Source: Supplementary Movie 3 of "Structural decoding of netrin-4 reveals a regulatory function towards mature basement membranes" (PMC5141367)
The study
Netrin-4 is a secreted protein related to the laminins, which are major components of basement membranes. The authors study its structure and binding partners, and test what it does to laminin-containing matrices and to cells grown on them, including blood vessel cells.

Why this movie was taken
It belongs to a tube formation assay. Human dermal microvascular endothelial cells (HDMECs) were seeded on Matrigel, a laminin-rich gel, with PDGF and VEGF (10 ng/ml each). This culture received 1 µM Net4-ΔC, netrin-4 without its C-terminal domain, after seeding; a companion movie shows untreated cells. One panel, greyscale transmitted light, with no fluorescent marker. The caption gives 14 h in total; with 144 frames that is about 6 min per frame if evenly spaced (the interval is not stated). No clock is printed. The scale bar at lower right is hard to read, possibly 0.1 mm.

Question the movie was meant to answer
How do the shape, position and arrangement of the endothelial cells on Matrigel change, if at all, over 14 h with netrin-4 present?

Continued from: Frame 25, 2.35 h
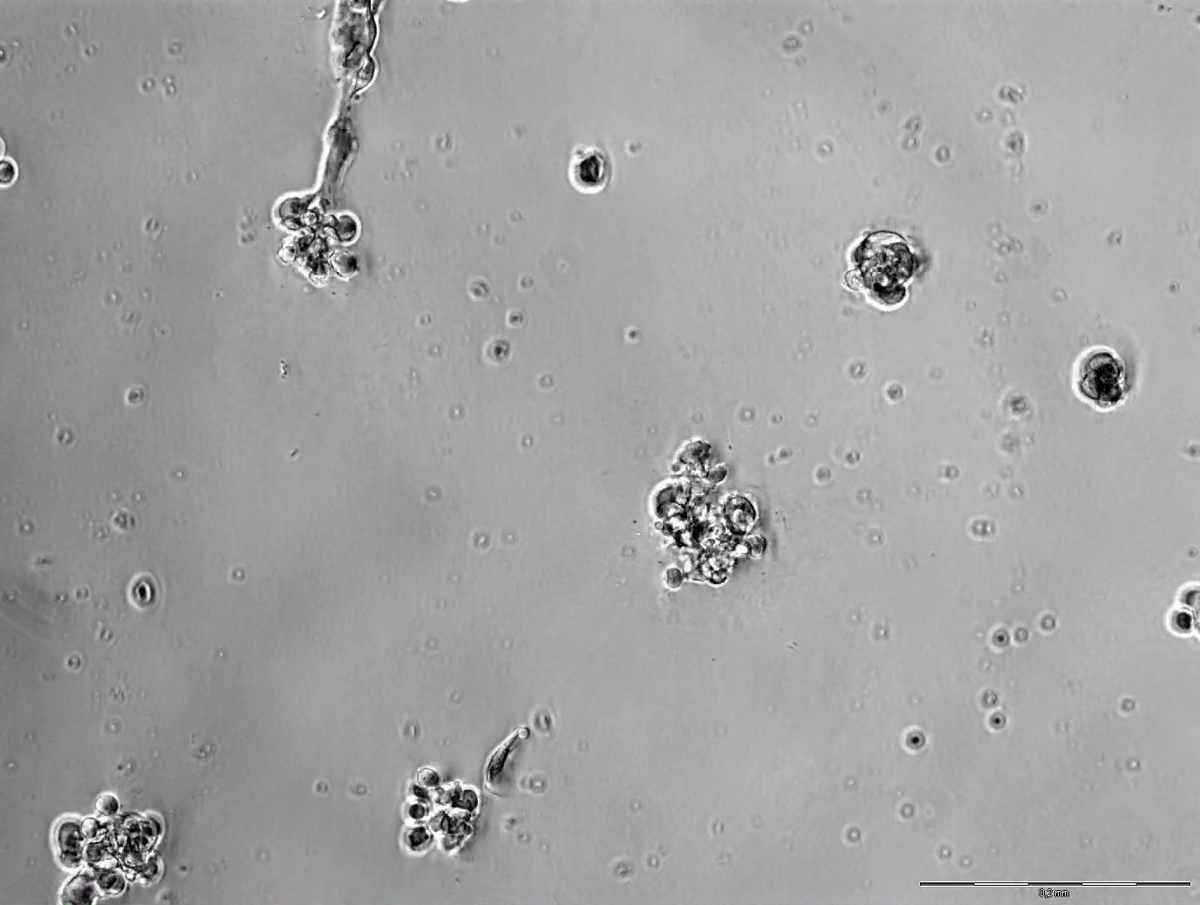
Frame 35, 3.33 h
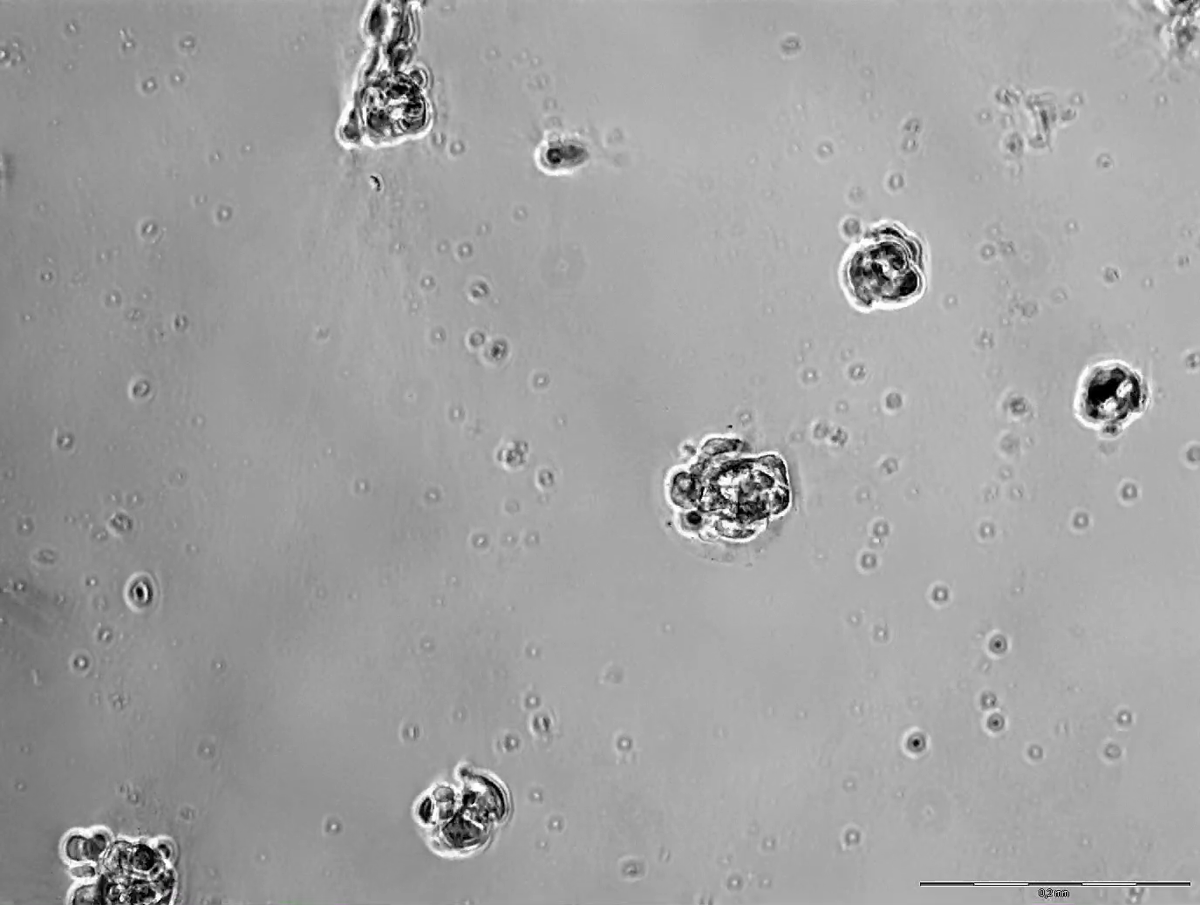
The endothelial cells are finishing the change from cords to compact aggregates, and traction on the gel now appears to accompany cell-cell pulling. In the upper-left chain, the slender linking cell shortens and rounds up as the terminal cluster is drawn steadily into the cord above. A speck beyond the cluster follows it by roughly 150 µm in an hour, about ten cell diameters, while many other particles barely move. The cluster is therefore probably dragging the gel surface or a fibre, which suggests that some matrix adhesion remains, so weak anchorage alone may not explain the collapse; a yielding matrix also fits.

Protrusion persists. The terminal cluster extends a side process, then withdraws it. Near the bottom, the free spindle touches its neighbouring clump, broadens, and wraps around it as a crescent, so cohesion captures a polarised cell. The isolated pair elongates again late. The central aggregate compacts, then gains flattened cells along its edge. Whether Net4-ΔC softens the gel is not measured here.

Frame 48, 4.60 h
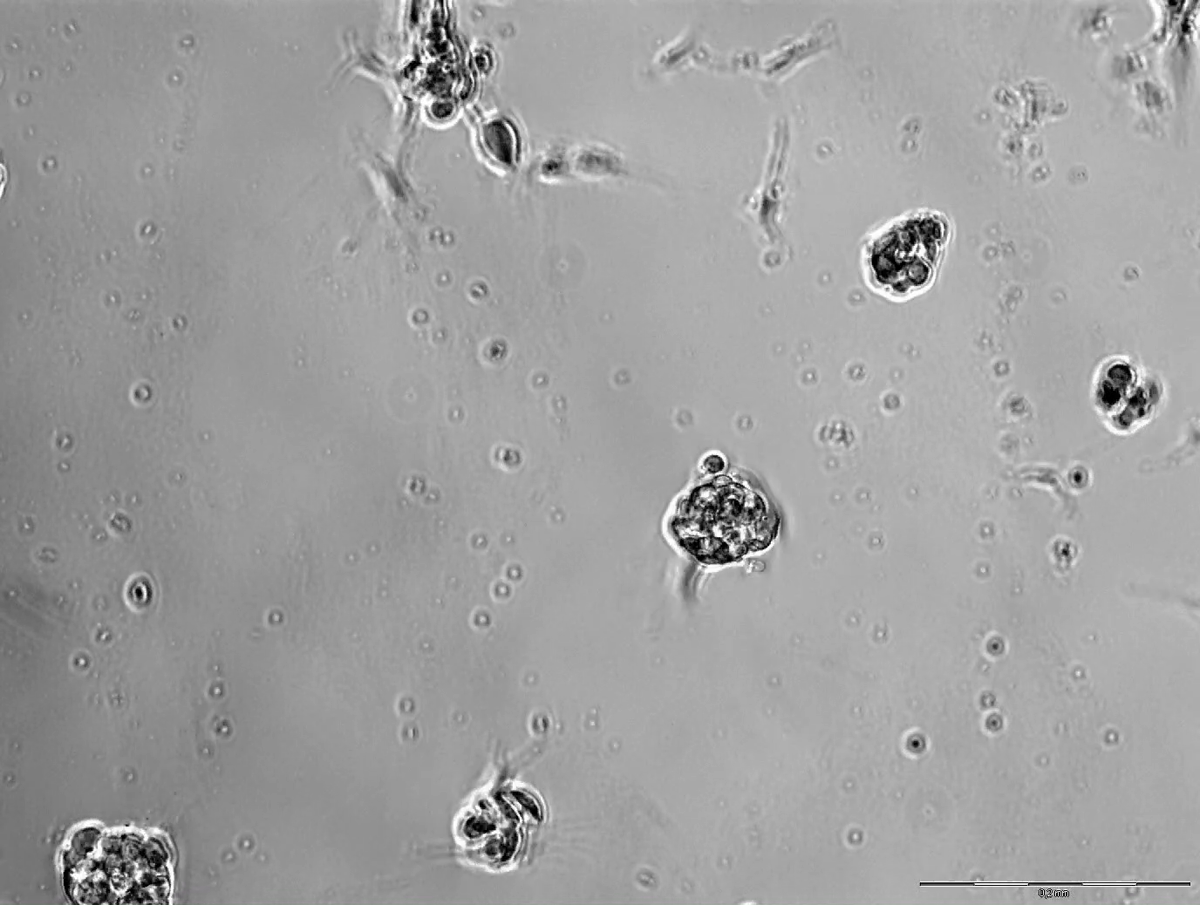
The endothelial cells switch from compaction to dispersal: individual cells leave the aggregates and crawl away, resembling sprouting from endothelial spheroids. The upper-right clump sends out a long process by 3.72 h, and a slender cell lies free beside it from 3.92 h, repeatedly changing its shape and direction. The rightmost clump then appears to release a spindle that later branches. Below the upper-left cluster, a fan of fine processes gives way to elongated cells, while one cell there draws into a compact, stalked body near the now-stretched isolated pair.

Cells must loosen their contacts and regain traction to do this, so 3.33 h was not the finishing stage I suggested, and weak anchorage becomes less convincing. Many emigrants are blurred while the clumps stay sharp, so they probably move in another plane, perhaps within the gel. Fine lines radiating from the bottom clump may be taut matrix or thin protrusions.

The central aggregate smooths and rotates: its internal texture and its attached round cell turn together by more than 100° between about 3.5 and 4.6 h. Coordinated crawling of the cells touching the gel probably drives this. A process emerges only late. In the untreated movie the cells stay in cords at this age and the gel between them remains bare, so dispersal is peculiar to the Net4-ΔC field.

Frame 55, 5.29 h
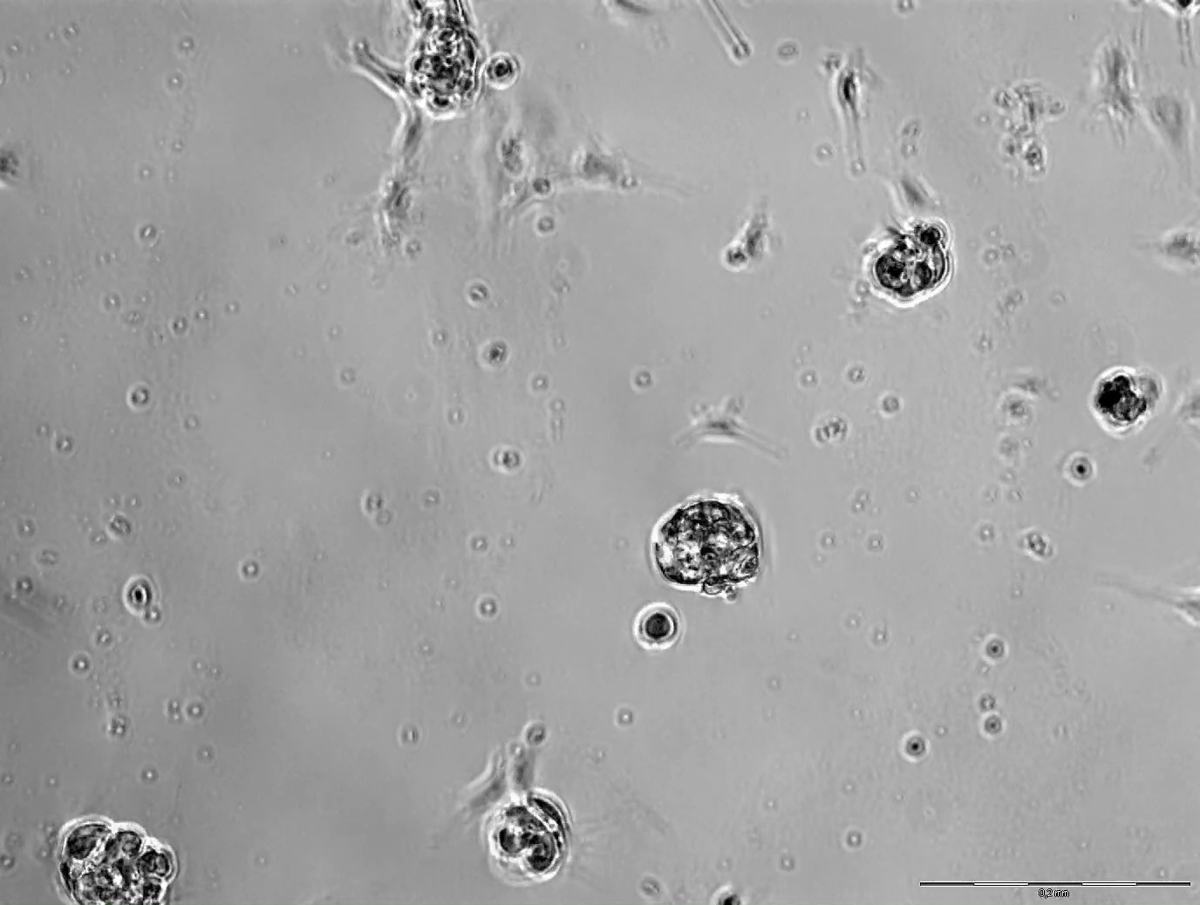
The endothelial aggregates keep shedding motile cells, and the central one now joins in. A blurred cell leaves its lower side by 5.09 h, while a process on the opposite side at 4.90 h is followed by a free, multi-armed cell there. The mass stays smooth and compact, so edge cells probably loosen their contacts while the core remains cohesive. The upper-right clump also sheds a cell: it lies as a crescent along the clump's rim at 5.00 h and is clear of it by about 5.2 h. Two thick processes grow from the bottom clump.

Attachment and shape change quickly. The wanderer left of the upper-right clump passes from three-armed to long spindle to short within half an hour, consistent with cycles of protrusion and rear retraction. Near the upper-left cluster, the stalked cell loses its stalk and rounds, is cleft into two dark bodies at 4.90 h, then gives way to two flattened bodies by 5.1 h. Rounding, a cleft and respreading as two make division likely, so some cells are probably proliferating. A sharp round cell appears at 5.29 h where the central aggregate's lower emigrant was; it may have lost traction or entered mitosis.

With Net4-ΔC present, these cells disperse without rebuilding cords.

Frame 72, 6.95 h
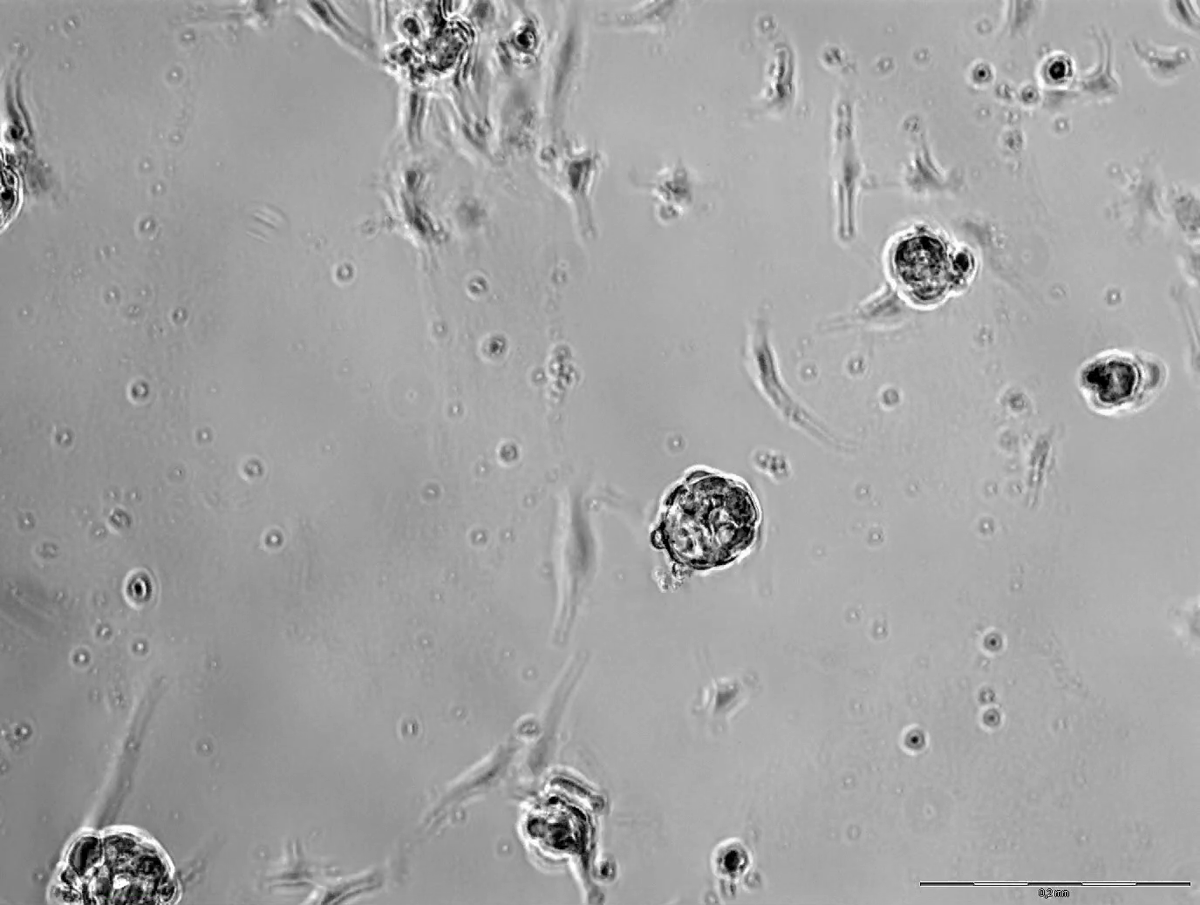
The endothelial aggregates are now sprouting steadily as well as shedding single cells. The lower-left clump sends out a process by 5.58 h that lengthens and persists, the upper-right clump holds an attached outgrowth from 5.87 h, and the bottom clump's two processes stretch into long spindles. Lasting extension suggests traction on or within the gel is now sustained, while the central core stays cohesive.

The round cell below the central aggregate probably divides. It stays round for about 20 min, shows a cleft at 5.58 h while touching the aggregate, and is two-lobed at 5.68 h. By 5.97 h two spread cells lie there; they crawl apart while joined by a thin strand and are separate by 6.46 h. Rounding, cleavage and respreading in that order fit mitosis with daughter separation better than another cell leaving the aggregate, though a nuclear label would settle it. Dispersed cells can thus still proliferate with Net4-ΔC present.

The cell above the aggregate shortens, reorients and becomes a long curved spindle, so it repeatedly repolarises. One bottom spindle now points end to end toward the cell beside the central aggregate, but a gap remains, and no network has re-formed.

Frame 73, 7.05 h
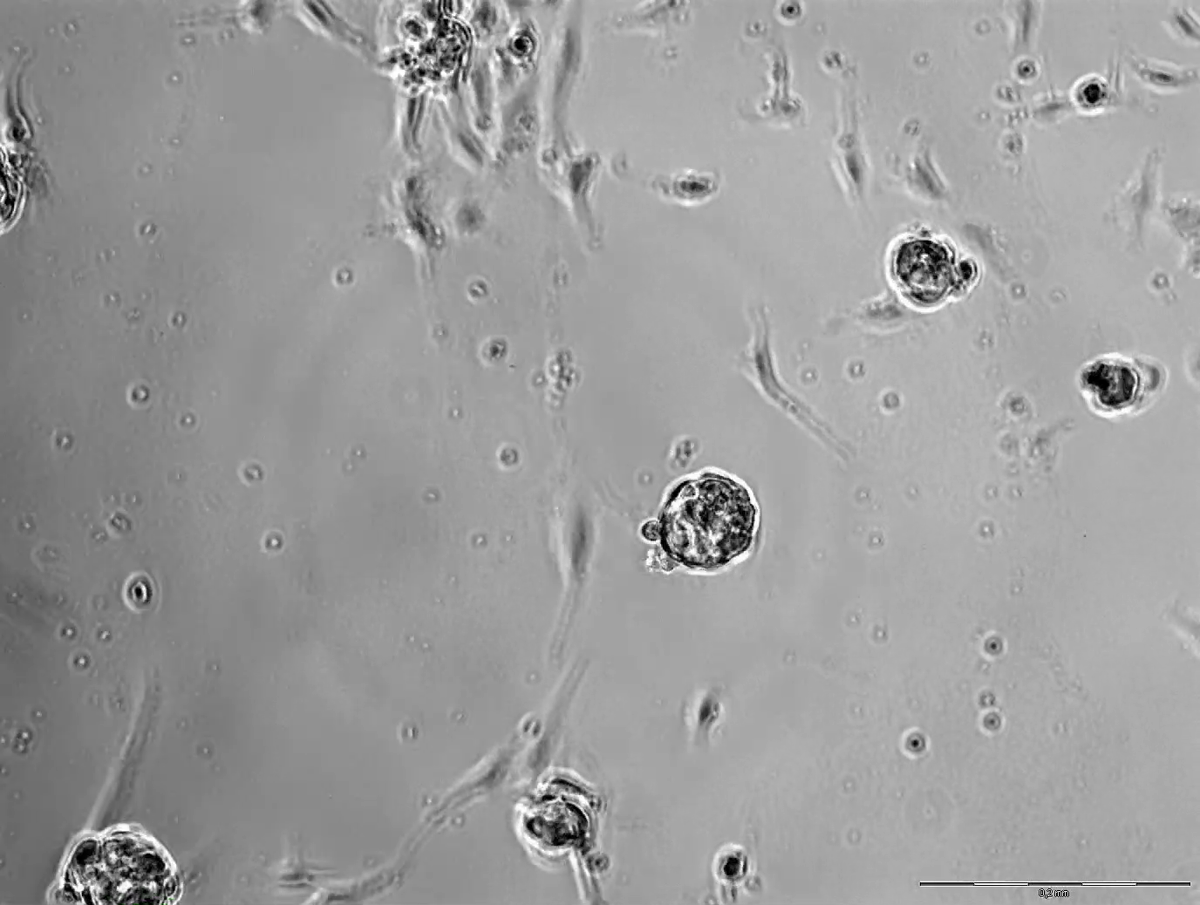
The endothelial cells that left the aggregates are starting to join end to end again. The leftward spindle from the bottom clump, separated from the elongated cell beyond it by a small gap at 6.95 h, now appears continuous with it, forming a multicellular cord. Protrusion along a shared axis probably brought the tips into contact, although overlap at different depths could look the same. The clump's other spindle and the cell beside the central aggregate now have tips lying almost side by side, but no junction is clear.

Other cells are in the retracting part of their motility cycle. The star-shaped cell right of the upper-left cluster draws in its arms and becomes a smooth, compact oval, and the long cell left of the upper-right clump shortens toward one end. Traction is therefore repeatedly gained and released. The aggregates themselves barely change. With Net4-ΔC present, cells can still align and link, but there is no mesh and the cord's persistence is untested.

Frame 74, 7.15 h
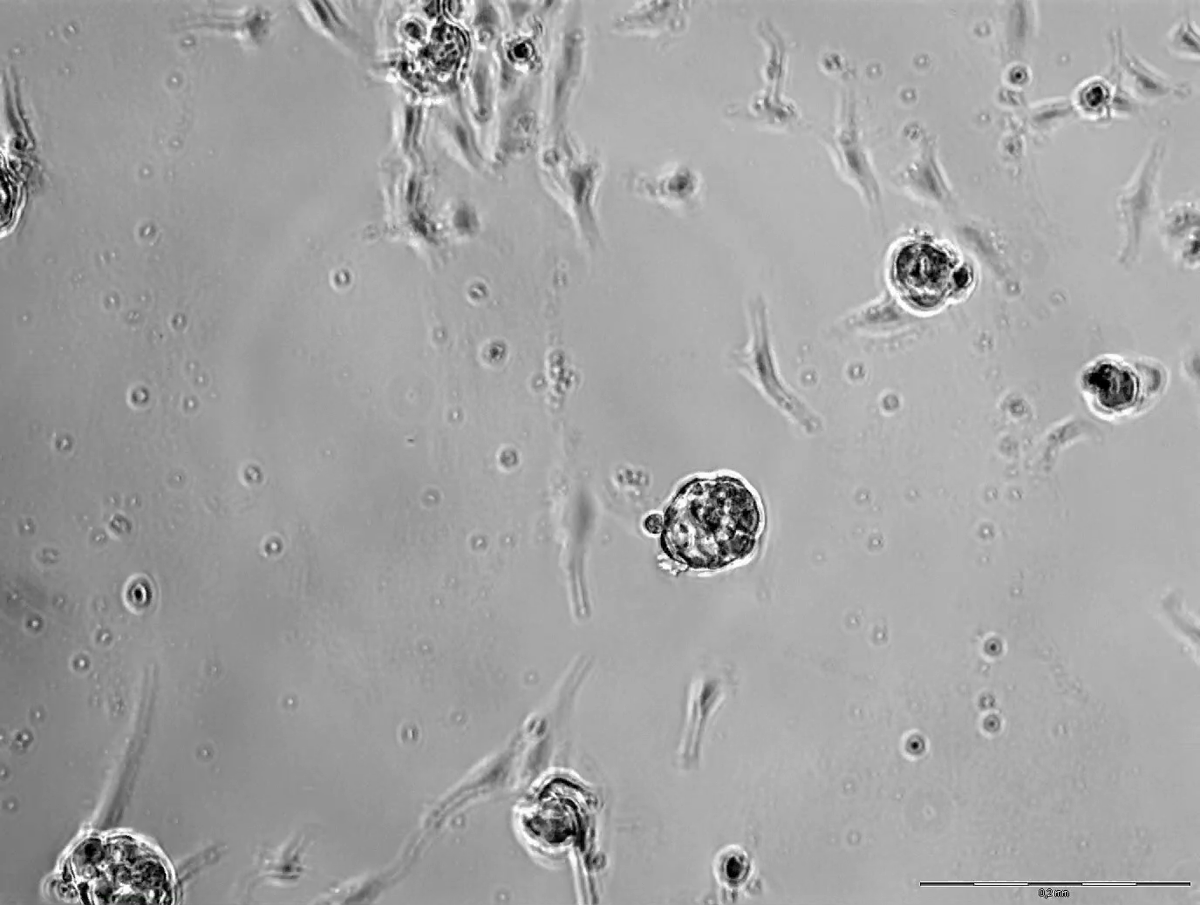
The dispersed endothelial cells are still cycling between protrusion and retraction, so alignment of their tips does not guarantee a lasting junction. The elongated cell left of the central aggregate pulls its lower end back and away from the bottom clump's upward spindle. Tips that lay almost side by side at 7.05 h are now separated, so no adhesion strong enough to hold them had formed there. The leftward cord from the same clump still looks continuous, although slender along part of its length, perhaps because it is under tension.

Elsewhere, the small compact cell below the central aggregate extends a straight process away from it within about 6 min, fast enough to suggest actin-driven protrusion. The long spindle above that aggregate instead retracts its lower end, and the compact oval farther up rounds further. The lower-left clump shows a clearer second outgrowth, while the aggregate cores stay cohesive. With Net4-ΔC present, motility continues, but linking remains selective and no mesh forms.

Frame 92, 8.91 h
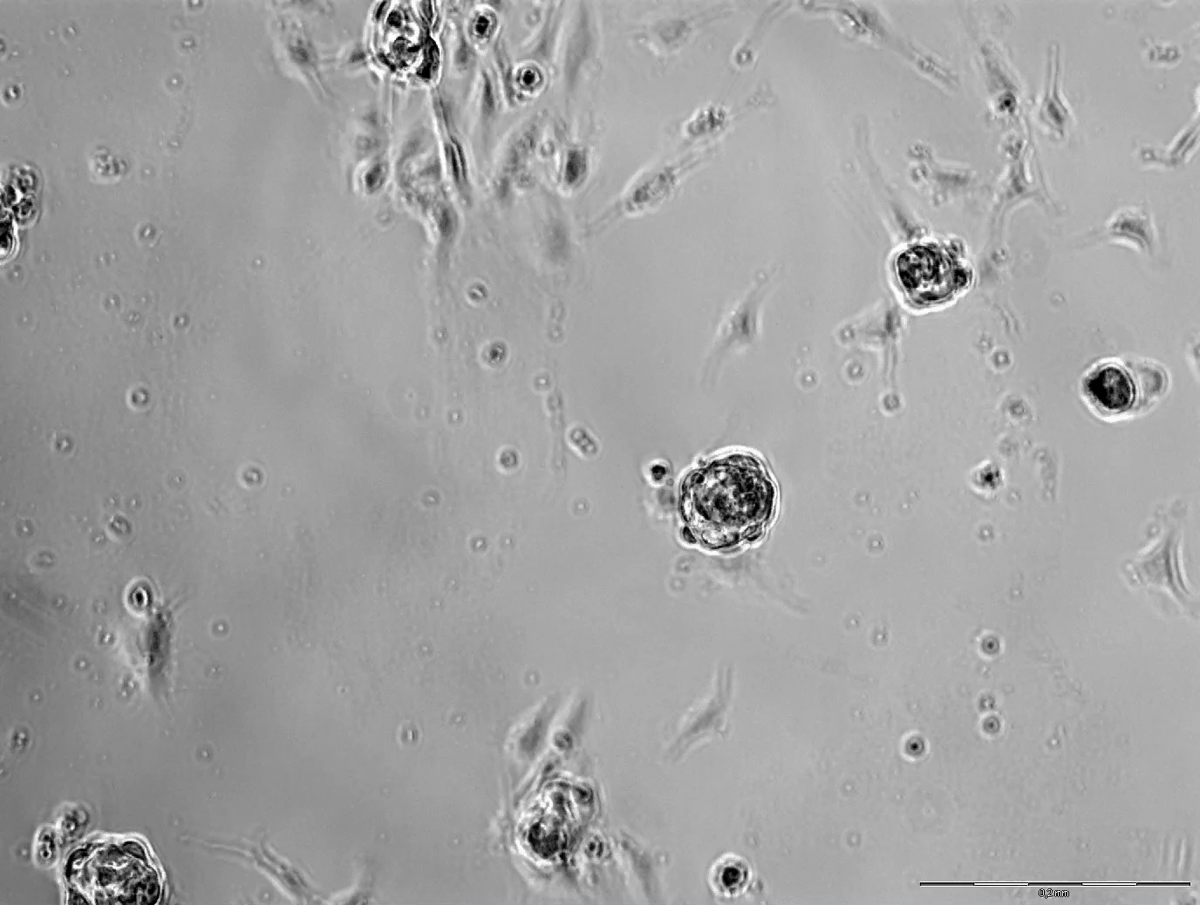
The endothelial cells are favouring dispersal over lasting links. The leftward cord from the bottom clump is already separated by 7.44 h, so the continuity I described was either a short-lived contact or overlap at different depths. The clump's remaining spindles then shorten. The lower-left clump's persistent outgrowth is free by 7.54 h: its cell body leaves the clump and follows the long process that was already reaching away over the gel, until the cell spreads beside a stationary round cell by about 8.4 h. That sprout was therefore probably the front of a departing cell, whose process gripped the matrix and pulled the body forward until its cell-cell contacts gave way.

Traction is sustained elsewhere. The elongated cell left of the central aggregate migrates toward the upper-left sprouting group, while the upper-right clump extends a new process from 8.32 h that keeps lengthening. A faint process also emerges beneath the central aggregate, whose core stays cohesive. Between the upper-left and upper-right groups, two cells align end to end from 8.62 h, although a junction is unproven. With Net4-ΔC present, motility persists without network recovery. Untreated cells still hold long multicellular cords at this time, though one of those cords also breaks, so link loss is not unique to this culture.

